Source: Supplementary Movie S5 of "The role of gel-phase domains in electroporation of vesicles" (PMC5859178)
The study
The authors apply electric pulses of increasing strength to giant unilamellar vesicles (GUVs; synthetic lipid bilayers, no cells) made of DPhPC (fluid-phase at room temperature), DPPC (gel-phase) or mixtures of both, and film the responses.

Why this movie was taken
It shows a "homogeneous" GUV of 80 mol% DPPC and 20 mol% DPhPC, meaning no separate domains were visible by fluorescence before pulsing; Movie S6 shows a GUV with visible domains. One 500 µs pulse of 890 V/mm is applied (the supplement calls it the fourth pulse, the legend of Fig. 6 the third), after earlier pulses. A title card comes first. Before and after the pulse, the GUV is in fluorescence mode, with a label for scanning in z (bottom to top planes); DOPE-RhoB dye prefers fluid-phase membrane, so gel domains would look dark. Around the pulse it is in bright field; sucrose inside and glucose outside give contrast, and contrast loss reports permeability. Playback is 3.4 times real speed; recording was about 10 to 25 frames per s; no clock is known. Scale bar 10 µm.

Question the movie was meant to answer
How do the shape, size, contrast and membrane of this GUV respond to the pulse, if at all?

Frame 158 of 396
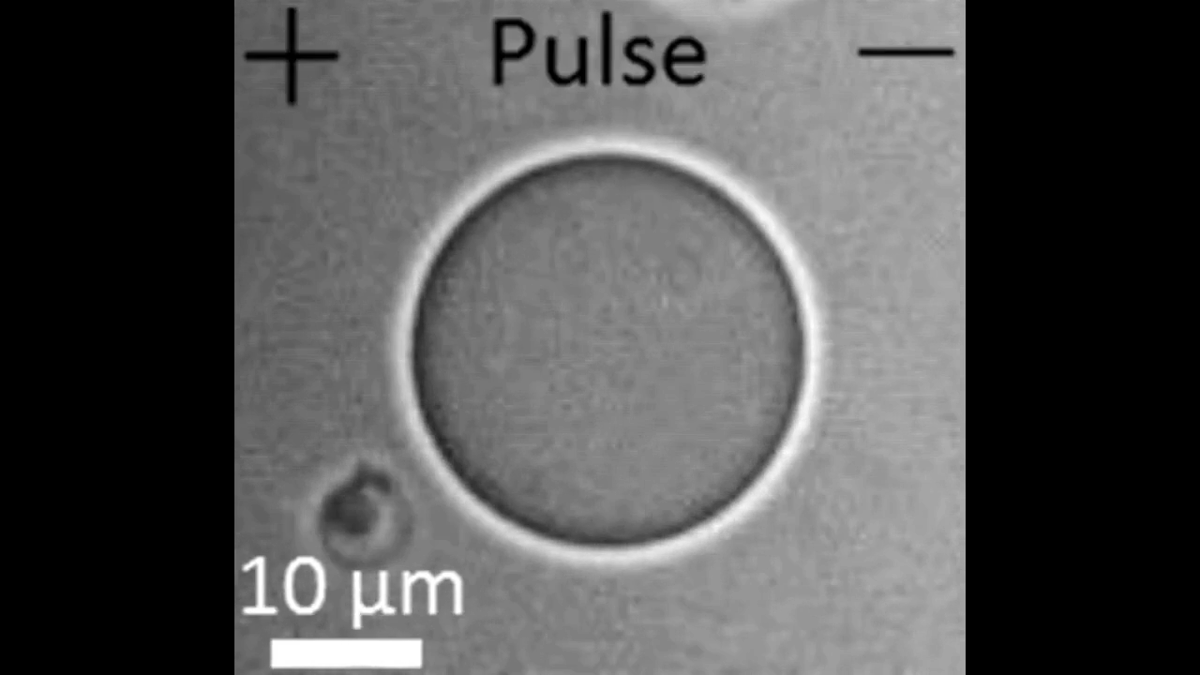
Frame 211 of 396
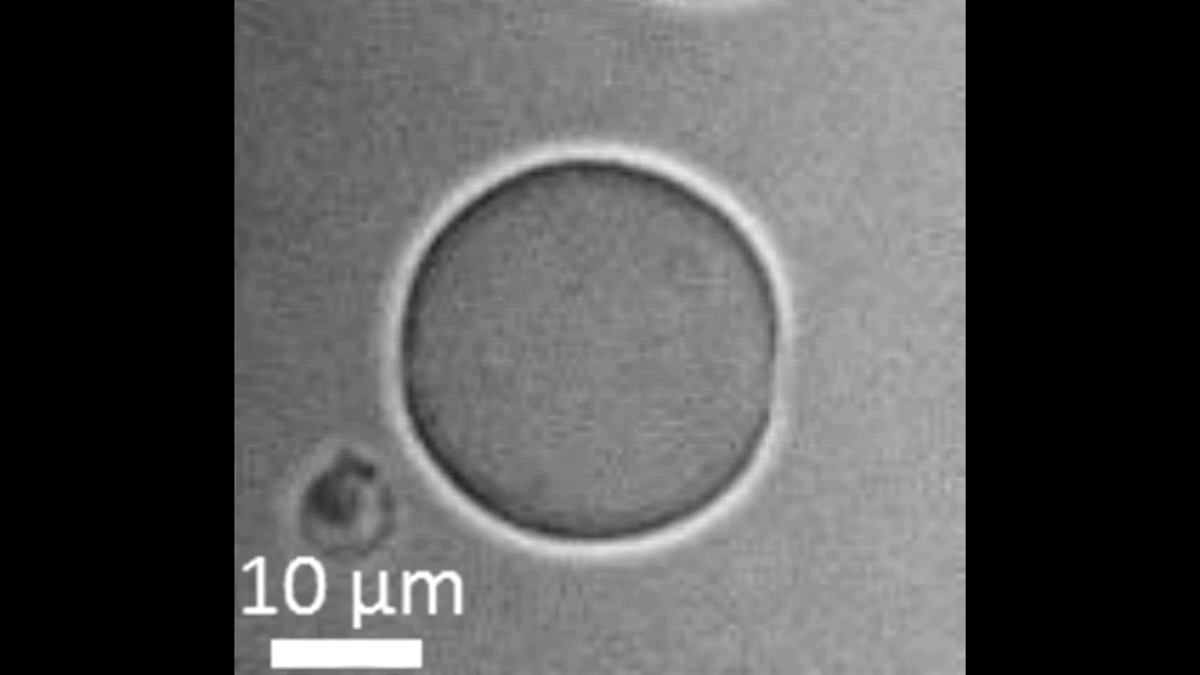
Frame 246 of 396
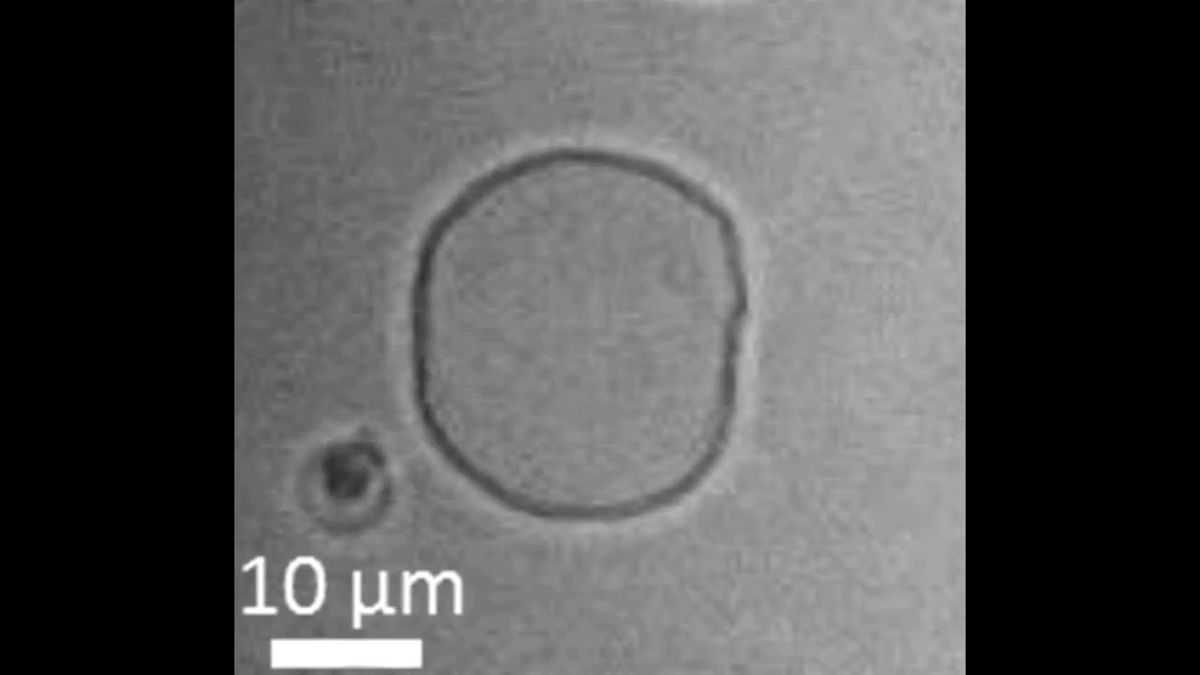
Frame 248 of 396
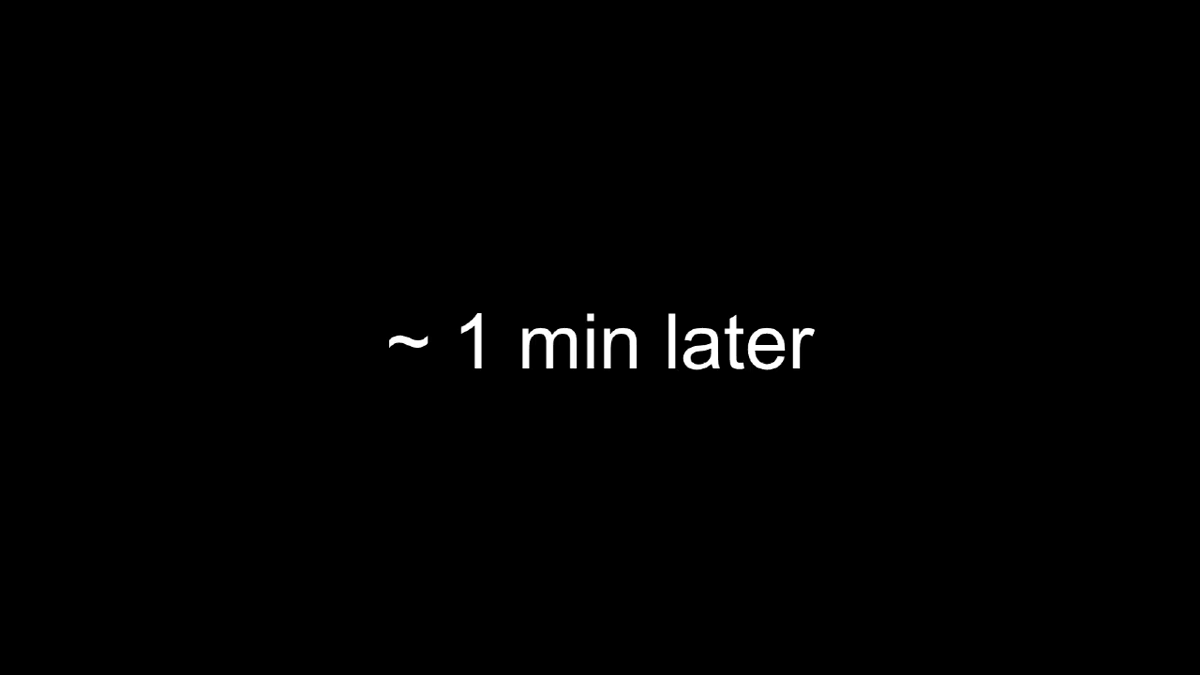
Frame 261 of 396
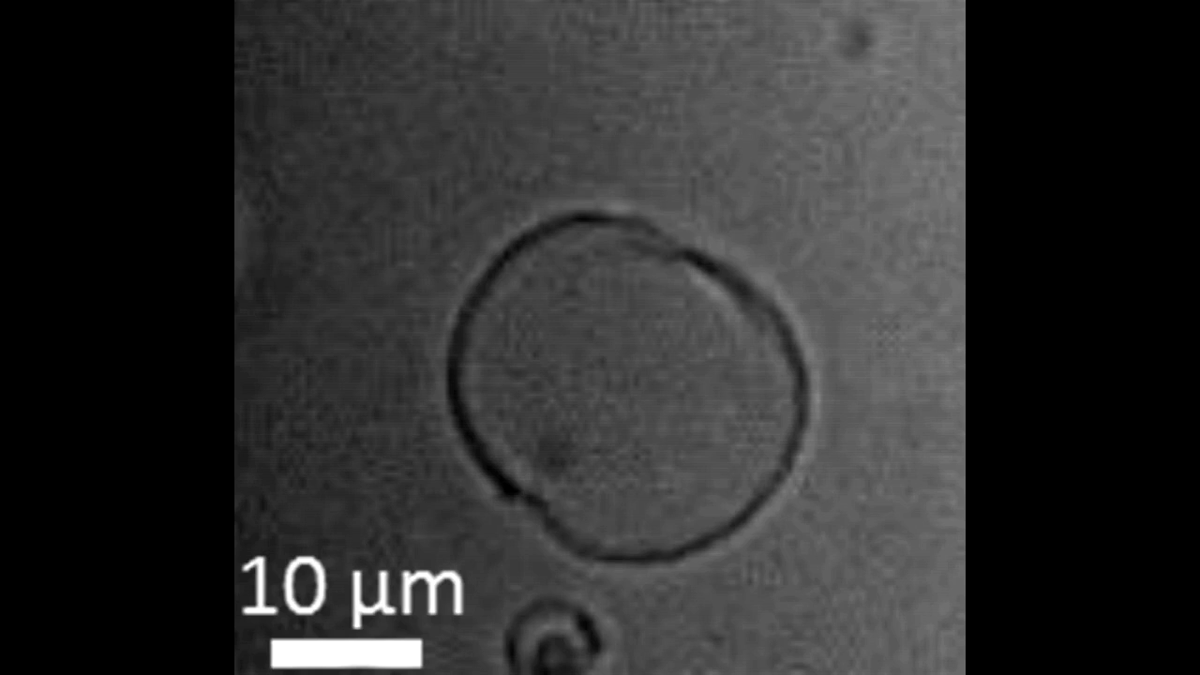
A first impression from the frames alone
The larger pore may have closed as an overlapping lap joint rather than edge to edge. Frames: the rim gap on the negative-electrode side becomes a flat, weak edge (211-215). A small step then sharpens near what was one lip of the gap (226-246). After the unseen minute, the matching site shows a double line, as if one sheet lay over the next (261-283), and a DOPE-RhoB-bright notch with no resolved hole (291-317). Established: pores in fluid bilayers close by line tension, and the edges fuse smoothly. Inference: the stiff gel lips may have slid past each other and locked, leaving a closed outline with a leaky seam. This could explain a scar and continued sugar exchange after the gap is no longer resolved. The notes call it a fold or overlap but do not trace it to a particular pore lip.

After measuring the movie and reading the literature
Stiff vesicle's pore sites become folded dents
In one stiff lipid vesicle, both places where an electric pulse opened a gap later sank into dye-bright folds, and the images lean towards inward folding rather than one edge sliding over the other, although the decisive minute was not filmed.

The question is whether the larger pore in this mostly gel-phase vesicle healed by one edge lying over the other. The tests that would decide it, sectioned high-resolution stacks and a local leak test, cannot be run on this movie, and the minute in which the seam forms was not shown.

What is seen, in one vesicle: at the pulse the rim facing the negative electrode drops to about a quarter of normal contrast over roughly 30 degrees (5 um), with a smaller gap opposite. After a frozen pause that side is flat and faint. It sinks inward over the next 35 frames while sugar contrast drains away, and a step sharpens beside the upper lip. After the cut, 2 of 2 pore sites are notches, with about 2.0 and 1.6 times the dye of the rest; the intact rim never exceeded 1.2.

Does the step mean a lap joint? Before the cut, corners near both old lips can be followed, but both rise above noise in only 4 of 12 traced frames, where they are 4.6-6.5 um apart. Equally sharp corners appear elsewhere, and the lower one fades by frame 246. This leans against lips that slid past each other, but it is not proof. After the cut, the left dent and debris suggest a turn of about 47 degrees, which puts the notch beyond the old gap; the right dent itself fits 66 degrees, which puts it on the gap. The match therefore decides nothing. In other focal planes the bright notch becomes a zigzag of pleats, and the smaller pore behaves alike.

The dye budget is informative. The outline shortened by about 150 px, yet the dye-weighted length fell only from 1230-1243 to 1180-1218 px, with about 100 and 25 px of excess in the two notches. Most of the shortening is matched by extra dye at the pore sites. Folding, overlap and, in part, gathered fluid lipid would all give this.

My inference is that weak pore sites buckled inward as the stiff vesicle lost volume (about 60%). A lap joint keeps about 15%, a little less for one that also leaks.

No other movie repeats it (0 of 5): in S4, mostly fluid, the rim is round again; the pure-gel vesicle in S3 has folds labelled by the authors but no pore lip to follow. The paper shows these pores and the notched outline in Fig. 6D and calls the result buckling, without tracing lips. Fig. S2 was read only as a caption. Leakiness after visible closure is known in charged fluid vesicles.

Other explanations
(1) Lap joint of two free lips (about 15%). For: double line near the upper lip; dye about two-fold; at +66 deg the notch lies on the old gap. Against: both lip corners visible and 4.6-6.5 um apart in 4 of 12 frames before the cut; late corners again separate at about +28 and +64 deg; same notch at the other pole; pleats in other planes. Could have formed in the missing minute.

(2) Fluid-lipid plug or expelled lipid at the old pores, bright because DOPE-RhoB prefers fluid membrane (about 15%). For: dye excess only at the two poles. Against: the contour is kinked and double in bright field; the excess roughly balances the lost outline, but that balance does not exclude dye gathering there.

(3) A tilted dent rim from another height drawing a second line (about 10% as sole cause). For: the notch changes with focus and the turn may be partly out of plane. Against: the kink persists across planes.

(4) Noise, compression or splice: rejected for the dent and dye signals, which far exceed the pre-pulse control; not rejected for single-frame corners.

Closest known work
Nearest opened: PMC5859178 (the source). Same vesicle; pores, buckling and lasting permeability reported; left as new is only the tracing of both pore sites to dye-bright dents and the dye budget, in one vesicle. It cites Knorr et al. for irreversible cracks in electroporated gel-phase vesicles; that paper was not found or opened (known only through). PMC8188222 (opened at keyword passages): charged fluid vesicles stay leaky through submicroscopic pores, with no dye build-up at pore rims. Same: leak after visible closure. Different: fluid membrane; no fold or lap joint in the passages read. PMC6544639 (only title and opening seen): an actin shell prevents macropores. Seven searches returned no lap-joint closure.

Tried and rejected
First contour fit latched onto labels and halo; discarded and replaced by a closed dynamic-programming trace. First dye script returned blanks at the radius limit; replaced by integration along the contour normal. Automatic tracing of S2 and S4 failed (implausible form factors, shifted centres), so those movies are judged by eye. Dye ratio as a test of two sheets against a three-layer pleat: rejected, since blurred values near 2 fit both. Contrast recovery as proof of closure: rejected, because it mainly reflects contrast loss elsewhere. An early impression that stored fold length matches each gap size was dropped as a claim: two sites in one vesicle, with blurred gap edges. A dip in the dye profile at frame 305, 244 deg coincides with a passing bright speck and is not read as a hole.

